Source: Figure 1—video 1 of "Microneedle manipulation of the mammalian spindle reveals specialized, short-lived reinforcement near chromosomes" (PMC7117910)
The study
The authors adapt glass microneedle manipulation to dividing mammalian cells, pulling on individual kinetochore-fibers (k-fibers, bundles of microtubules attached to chromosomes) during live imaging, to test how these fibers are held in the spindle.

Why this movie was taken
It is part of the basic description of the method. One otherwise untreated PtK2 (rat kangaroo kidney epithelial) cell, in metaphase at the start, stably expresses GFP-α-tubulin (yellow, microtubules). Blue is the microneedle tip, coated with BSA-Alexa 647. The needle is placed next to an outer k-fiber and moved roughly perpendicular to the pole-pole axis, away from the spindle, about 2.5 µm over about 60 s. Movement starts at 00:00; the caption gives needle removal at 00:51. Spinning disk confocal, maximum intensity projection, single panel. One frame every 5 s before and during manipulation; the later interval is not stated, so follow the printed clock (min:sec, −00:14 to 25:45). Many file frames are repeats. Scale bar 5 µm.

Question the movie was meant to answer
How do the spindle and the cell behave during the pull and after the needle is taken out?

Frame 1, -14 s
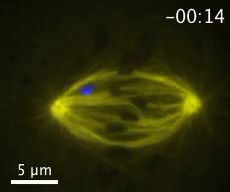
This PtK2 cell holds a bipolar metaphase spindle, a steady-state machine whose tubulin turns over continuously while its overall shape persists. GFP-α-tubulin marks two focused poles about 14 µm apart, with faint astral microtubules radiating from them. Thick k-fibers run from each pole toward the equator and end at kinetochores. Dark gaps there, such as the one between the paired ends of the uppermost fibers, are probably chromosomes, which are unlabelled and exclude tubulin. PtK2 cells have few chromosomes, so single k-fibers can be resolved. From other work, motors and crosslinkers focus the poles, and non-kinetochore microtubules, including bridging fibers, link k-fibers to each other and to their sisters. These connections are mostly too dim to separate here.

The needle tip already sits on the inner side of the outer k-fiber, about 3.5 µm from its pole, between it and the next bundle inward. Moving outward, it will load that fiber from the side. Where the fiber bends, pivots or detaches should show where it is anchored: at the pole, at the chromosome or along its length.

Before the pull, the spindle is symmetric, the outer fiber is smoothly bowed and both poles are intact, so the needle's presence has not visibly deformed it.

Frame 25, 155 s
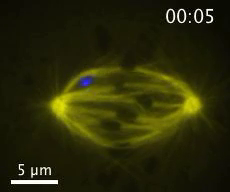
The outer k-fiber has begun to bear load and is bending while staying attached at both ends. Before the clock reached zero, the fiber kept its shallow bow. In the next 5 s the needle moved outward by a little under 1 µm, and the fiber became more sharply curved around it. Its pole-side stretch swings outward by about 10° relative to the spindle axis while neighboring bundles keep their angles, so the fiber is pivoting where it enters the pole. The stretch from needle to kinetochore now runs closer to parallel with the axis, whereas a fiber free at its kinetochore end would be expected to swing outward bodily about the pole.

The near pole has already followed by about 0.3 µm, well above its movement before the pull, so some load passes into the pole from the start; pole spacing is unchanged and the far side keeps its shape. The kinetochore end and its sister fiber shift outward only slightly. Holding the chromosome-proximal segment probably involves crosslinks to neighboring microtubules as well as the kinetochore attachment; this frame cannot separate them.

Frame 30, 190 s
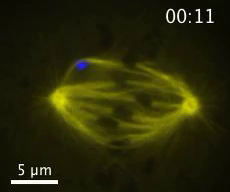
The loaded k-fiber pivots further about its pole and pulls part of the spindle along with it. In about 6 s the needle moved outward by roughly 1.7 µm. The pole-side stretch steepens by about another 13° relative to the spindle axis, while neighboring bundles at that pole keep their angles, so the pole lets this one fiber turn without splaying the rest. The near pole follows by about 0.7 µm while the far pole barely moves, so the spindle also tilts slightly with pole spacing nearly unchanged.

The k-fiber bends sharply at the needle, and its chromosome-side stretch now slopes back inward. Its kinetochore end moves outward only about 0.5 µm, and the sister's end follows similarly. This supports a hold on the fiber's end near the chromosome. A faint strand continuing from that end into the opposite half-spindle could be a bridging fiber, one plausible restraint, though overlap in projection is possible.

The pole-side segment is much dimmer but still traceable to the pole. It may have lost or splayed some microtubules, or been pulled partly out of the imaged volume; detachment is not shown.

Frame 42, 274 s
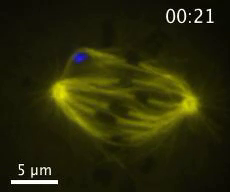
The k-fiber keeps pivoting at its pole while the near half-spindle turns with the needle. The fiber holds its shape through 00:16 while the needle pauses. By 00:21 the needle is about 0.7 µm farther out than at 00:11, and the near pole has risen by about the same amount. The far pole stays put and pole spacing is nearly unchanged, so the spindle tilts more. The pole-side stretch steepens by a further 5–10° relative to the tilted axis, while its neighbors keep theirs, so most but not all of this step is taken up by rotation. Neighboring bundles and the opposite outer fiber shift with the near pole, which remains focused. Together with the dim but continuous pole-side segment, this argues against detachment, though needle drag on the surrounding cytoplasm could contribute.

The chromosome-side stretch slopes inward more steeply, while its kinetochore end moves out only about 0.3 µm and the sister's end about 0.2 µm. Restraint of the end persists. That stretch now looks split into finer strands, which may be splaying microtubules, non-kinetochore microtubules drawn along, or separate fibers overlapping in projection.

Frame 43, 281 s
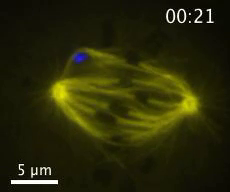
The spindle shows no new response here, because no time has passed for the cell: the printed clock still reads 00:21, and this is a repeat of the same exposure. The bent k-fiber, the raised near pole and the tilted spindle are identical to the previous frame. That sameness therefore cannot be read as the spindle holding steady under load or reaching a force balance, and it says nothing about whether the fiber, its pole or the restraint near the chromosome relaxes over time. The next advance of the clock is needed to test that.

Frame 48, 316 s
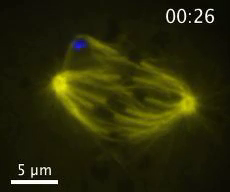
The k-fiber is still coupled strongly enough to swing the spindle around further. In 5 s the needle moved out about 1.4 µm and the near pole followed by about 0.8 µm. The far pole stayed nearly fixed and pole spacing held near 14 µm, adding about 3.5° of tilt. The mid-spindle chromosome gaps and the opposite outer fiber moved the same way, a little more than half as far as the pole. This fits a crosslinked structure pivoting near its far pole, although needle drag on cytoplasm could still help.

The pole lags the needle, so the dim pole-side segment turns still more steeply, now standing roughly 80–85° from the spindle axis, and is about 0.4 µm longer between needle and pole. The other bundles at this pole keep their spread, so the pivot remains confined to the pulled fiber. The segment is traceable, with no visible detachment.

The chromosome-side stretch slopes inward more steeply while the sister's end barely moves, so the fiber's end stays held. Its strands are more clearly separated, with a shallower inner one lagging; splaying or separately anchored neighboring microtubules are both possible.

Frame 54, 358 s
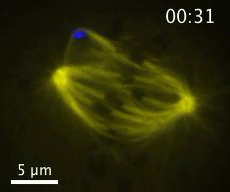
The spindle is still turning as a connected body, and the pulled k-fiber now stands about perpendicular to the spindle axis where it leaves the pole. In 5 s the needle moves out about 1.1 µm and the near pole follows by about 0.7 µm. The far pole barely moves and pole spacing stays close to 14 µm, adding roughly 3° of tilt. The fiber's angle at the pole changes only a few degrees in this step, after swinging some 35° since the pull began, while the other bundles of that pole have kept theirs.

The chromosome-side stretch steepens more than this tilt alone explains, so rotation relieves only part of the strain. It now lines up with a thin strand passing inside the sister's end into the opposite half-spindle. That supports a bridging microtubule connection resisting the pull, although overlap in projection could look the same. The sister fiber holds its course rather than swinging toward the needle, so reorientation remains local.

The pole-side segment is thin and gently bowed but traceable to the focused pole. No detachment is visible.

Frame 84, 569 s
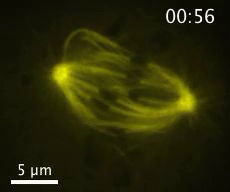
The deformed spindle does not snap back when the load is taken away. Between 00:31 and 00:51 the needle is held almost still and the near pole creeps only a few tenths of a micrometer farther outward, so the large rotation stopped when the pulling stopped. By 00:56 the needle is gone, yet the k-fiber's crest stays about as far out, the spindle stays tilted and the poles remain focused about 14 µm apart. The sharp bend at the needle has rounded into a smooth arch, which suggests quick local elastic relaxation, while wider recovery probably awaits slower microtubule and crosslink remodeling.

The pole-side segment can now be traced clearly to the pole, so its earlier dimness was probably due at least partly to displacement out of the imaged volume. The chromosome-side strands are more separate, and a bundle just inside them is clearer. The thin strand toward the sister half-spindle faded by 00:51; its loss, breakage or a focal shift are all possible, which leaves the bridging interpretation tentative.

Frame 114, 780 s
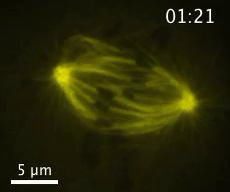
The bent k-fiber has begun to recover locally, while the spindle as a whole keeps its new orientation. Over 25 s without the needle, its crest sinks back toward the spindle by about 0.7 µm, gradually and perhaps fastest in the first 5 s. Both poles stay nearly fixed, about 14 µm apart and still tilted. The fiber's shape and the spindle's rotation therefore relax separately, and the rotation has no obvious elastic restoring force on this timescale.

The pole-side segment fades and becomes more diffuse, and is barely traceable by 01:16–01:21. This could be microtubule loss, splaying or movement out of focus; breakage cannot be excluded, although the chromosome-side stretch does not swing free. That stretch still slopes inward but flattens as the crest sinks, from about 15° to under 10° relative to the spindle axis, so this part relaxes too. The neighboring bundle inside it is straighter and clearer.

A faint strand now extends past the sister's end along the chromosome gap, possibly a non-kinetochore microtubule. Astral microtubules are also more apparent, consistent with continuing polymer turnover or a focal shift.

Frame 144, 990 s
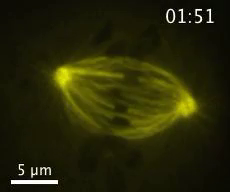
The pulled fiber's arch is no longer seen, and a minute after needle removal the spindle has a smooth, nearly symmetric outline in its new orientation. Until 01:31 the displaced k-fiber remains a fading arch, sinking only slightly. By 01:36 the arch is gone and the outermost near-side microtubules lie about 1.6 µm closer to the spindle. At 01:42 fibers and chromosome gaps across the whole spindle change again, then little by 01:51. Both poles stay focused about 14 µm apart, still tilted.

These two abrupt steps are probably largely a shift of the imaged depth: dark bodies in the cytoplasm, well away from the spindle, change shape at the same moments, although no force is being applied. The slow sinking before 01:31 is therefore the firmer sign of recovery. The pulled fiber may have been drawn back by crosslinks and pole-focusing motors, lost microtubules through turnover, or left the imaged volume.

Straight, robust k-fibers reach the chromosome gaps from the near pole, and a continuous outer arc spans the two half-spindles, perhaps including bridging microtubules or overlapping fibers. No lasting collapse or pole splitting is visible.

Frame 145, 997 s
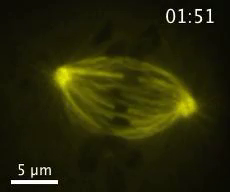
The spindle shows no new behavior here because the cell has not aged: the printed clock still reads 01:51, and the tilted spindle, both focused poles, the k-fibers and the chromosome gaps match the previous frame, so this is a repeat of one exposure. The sameness is not evidence that the spindle has settled into its new orientation or finished repairing the pulled region.

What stands is the state at 01:51, one minute after the caption's removal time: a bipolar, smoothly outlined spindle that is still tilted. Whether the tilt persists, whether the chromosomes stay aligned, and whether this cell goes on to anaphase can only be judged once the clock advances.

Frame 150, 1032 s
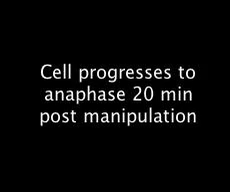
The cell is not visible in this interval. A text card replaces the image, and the authors report on it that this cell enters anaphase about 20 min after manipulation. That is their statement, and no frame so far shows it.

If the coming frames bear it out, the pull did not permanently block division. From other work, anaphase begins once the spindle assembly checkpoint is satisfied: kinetochores hold enough microtubules to stop inhibiting APC/C, which then triggers securin and cyclin B destruction and lets separase cut cohesin. Anaphase would therefore suggest that the pulled chromosome kept its attachment or regained it. It would not tell us which, nor whether the delay was normal, since the time this cell had already spent in metaphase is unknown.

The evidence to look for is shortening k-fibers, chromosome gaps moving apart toward the poles, and microtubules persisting between them. Any reorientation or repair during the skipped minutes will have gone unseen.

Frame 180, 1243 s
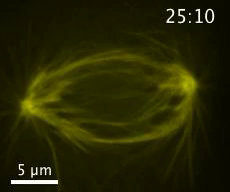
The cell is now in anaphase, so it has satisfied the spindle checkpoint and the pull did not permanently block division. About 24 min after needle removal, the poles are about 17 µm apart, up from 14 µm, and several inner k-fibers are short stubs tapering within roughly 3–5 µm of each pole. The middle has emptied of thick fibers. This fits chromosome-to-pole movement (anaphase A) by k-fiber shortening together with pole separation (anaphase B), though the chromosomes are unlabelled and onset fell in the unseen gap.

The tilt left by the needle has not lasted: the axis has turned about 20° back and past its starting orientation, provided the field was not rotated meanwhile. Thin strands and long outer arcs still join the two halves. They probably include antiparallel interpolar microtubules, which in other work are bundled by PRC1 and slid apart by kinesins, while cortical dynein can pull on asters like the prominent ones here.

Both poles are focused and the halves look comparable, so no lasting structural defect is evident. The manipulated fiber cannot be identified, so its repair, and accurate segregation of its chromosome, remain inferred.

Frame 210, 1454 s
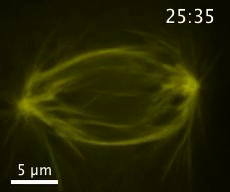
The anaphase spindle is still elongating and pulling its two halves apart. In 25 s, pole spacing rises from about 16.9 to 17.4 µm, with both poles moving outward, or roughly 1.3 µm/min; most of the gain comes by 25:25. The tapered tips of the central k-fiber stubs separate by about 0.7 µm, only slightly more than the poles, so they are mainly carried along with the poles and any k-fiber shortening in this interval is small, near the limit of what these blurred tips can show. Pole separation (anaphase B) therefore dominates here, inferring chromosome positions from the fiber ends.

The long outer arcs stay continuous while the poles separate. The upper one gathers into a tighter bundle and bows outward by about half a micrometer, the lower one less. Antiparallel microtubules sliding while they grow and are crosslinked could do this, and astral pulling could contribute; the frames do not separate these forces. A thin oblique strand becomes visible in the interior, either polymerizing or moving into focus.

Both poles stay focused and both halves advance, so the earlier pull leaves no obvious defect in anaphase movement. No cleavage furrow is visible.

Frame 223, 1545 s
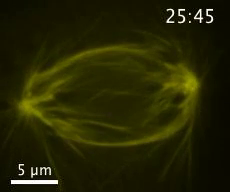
The spindle has stopped elongating detectably over these 10 s, while its k-fiber stubs still draw toward the poles. Pole spacing stays at about 17.4 µm, although the earlier rate predicts about 0.2 µm of growth. The stub tips nevertheless move poleward by roughly 0.1–0.15 µm in each half, so k-fibers are probably shortening (anaphase A) while pole separation pauses or slows. The shift is close to the limit of measurement and the interval short.

The interpolar microtubules are still rearranging. The upper arc bows outward by about 0.2 µm and the lower one slightly less, both staying continuous. Sliding or growth that outpaces pole separation could buckle them outward, though a small focal shift could look similar. The thin oblique interior strand shortens, probably by depolymerizing or leaving focus.

No cleavage furrow appears before the movie ends, so cytokinesis is not shown. Overall, the pull bent the k-fiber, pivoted it about its pole and rotated a connected spindle without visible detachment. After removal, the spindle regained its smooth outline and the cell entered anaphase; accurate segregation of the pulled chromosome remains untested here.

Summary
The metaphase spindle is a turning-over microtubule network whose k-fibers join chromosomes to focused poles and, in other work, crosslink to neighboring microtubules. At −00:14 the cell held a symmetric spindle about 14 µm long. From 00:00 to 00:31 the needle pulled an outer k-fiber outward by nearly 6 µm. The fiber bent sharply at the needle and pivoted about its pole, from about 50° to nearly perpendicular to the spindle axis, while neighboring bundles of that pole largely kept their angles. Its chromosome end moved out far less than the needle. The near pole followed the needle by a little over 3 µm and the far pole hardly moved, so the spindle also turned roughly 13° as a connected body with its length nearly unchanged. Rotation nearly stopped when the needle was held (00:31–00:51). At 00:56, without the needle, the fiber was a smooth arch, which sank by about 0.7 µm by 01:21 and was no longer seen at 01:36. The spindle at 01:51 was smooth but tilted. After an unseen gap, the cell was in anaphase: its poles reached about 17.4 µm apart, central k-fibers were short, and long arcs still joined the halves at 25:45.

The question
The movie answers this clearly for overall behavior and only partly for mechanism. During the pull, the fiber bends without visible detachment, pivots at a pole that stays focused, keeps its chromosome end close to the spindle, and swings the spindle around. The chromosome-side stretch itself changes slope by about 40°, so this cell shows a held end more clearly than a held orientation. In other PtK2 cells, k-fibers pivot at poles but not near chromosomes, where PRC1-dependent anchorage acts over about 3 µm [PMC9642996]. The whole-spindle tilt is not proof of that anchorage: a PRC1-depleted cell in this study also turns under the needle. After removal, curvature relaxes slowly to 01:31, whereas the tilt lasts at least to 01:51. The abrupt smoothing at 01:36–01:42 coincides with changes in the surrounding cytoplasm and is probably in large part a focal shift. The cell later enters anaphase, but onset rests on the text card. Repeats at 00:21 and 01:51 add no evidence. Restraining molecules and accurate segregation are not shown.

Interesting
1. The tilt did not survive to anaphase. By 25:45 the manipulated side's pole lies on the opposite side of level, about 20° from its angle at 00:56. Cortical dynein pulling on astral microtubules may have reoriented the spindle. I am fairly sure of the change if the field was not rotated, but not of its cause. Image the gap in pulled and unpulled cells, with dynein–NuMA perturbed.

2. The pulled fiber's traced contour grew from about 7.5 µm to over 9 µm by 00:21. It may have polymerized at the kinetochore, slid, or let splayed strands extend its apparent length; my confidence is low because its end is unlabelled and depth is projected. Length change during such pulls is reported in other PtK2 cells [PMC9642996]. Photomark tubulin on the fiber, label kinetochores and image in three dimensions.

3. The gap between the outer sister-fiber ends looks wider at 00:56 than at −00:14, by an amount that depends on which strand is taken as the fiber's end. Stretched centromeres, partial detachment or a focal shift could explain this; confidence is low. Label both kinetochores and Mad1 to measure stretch and attachment.

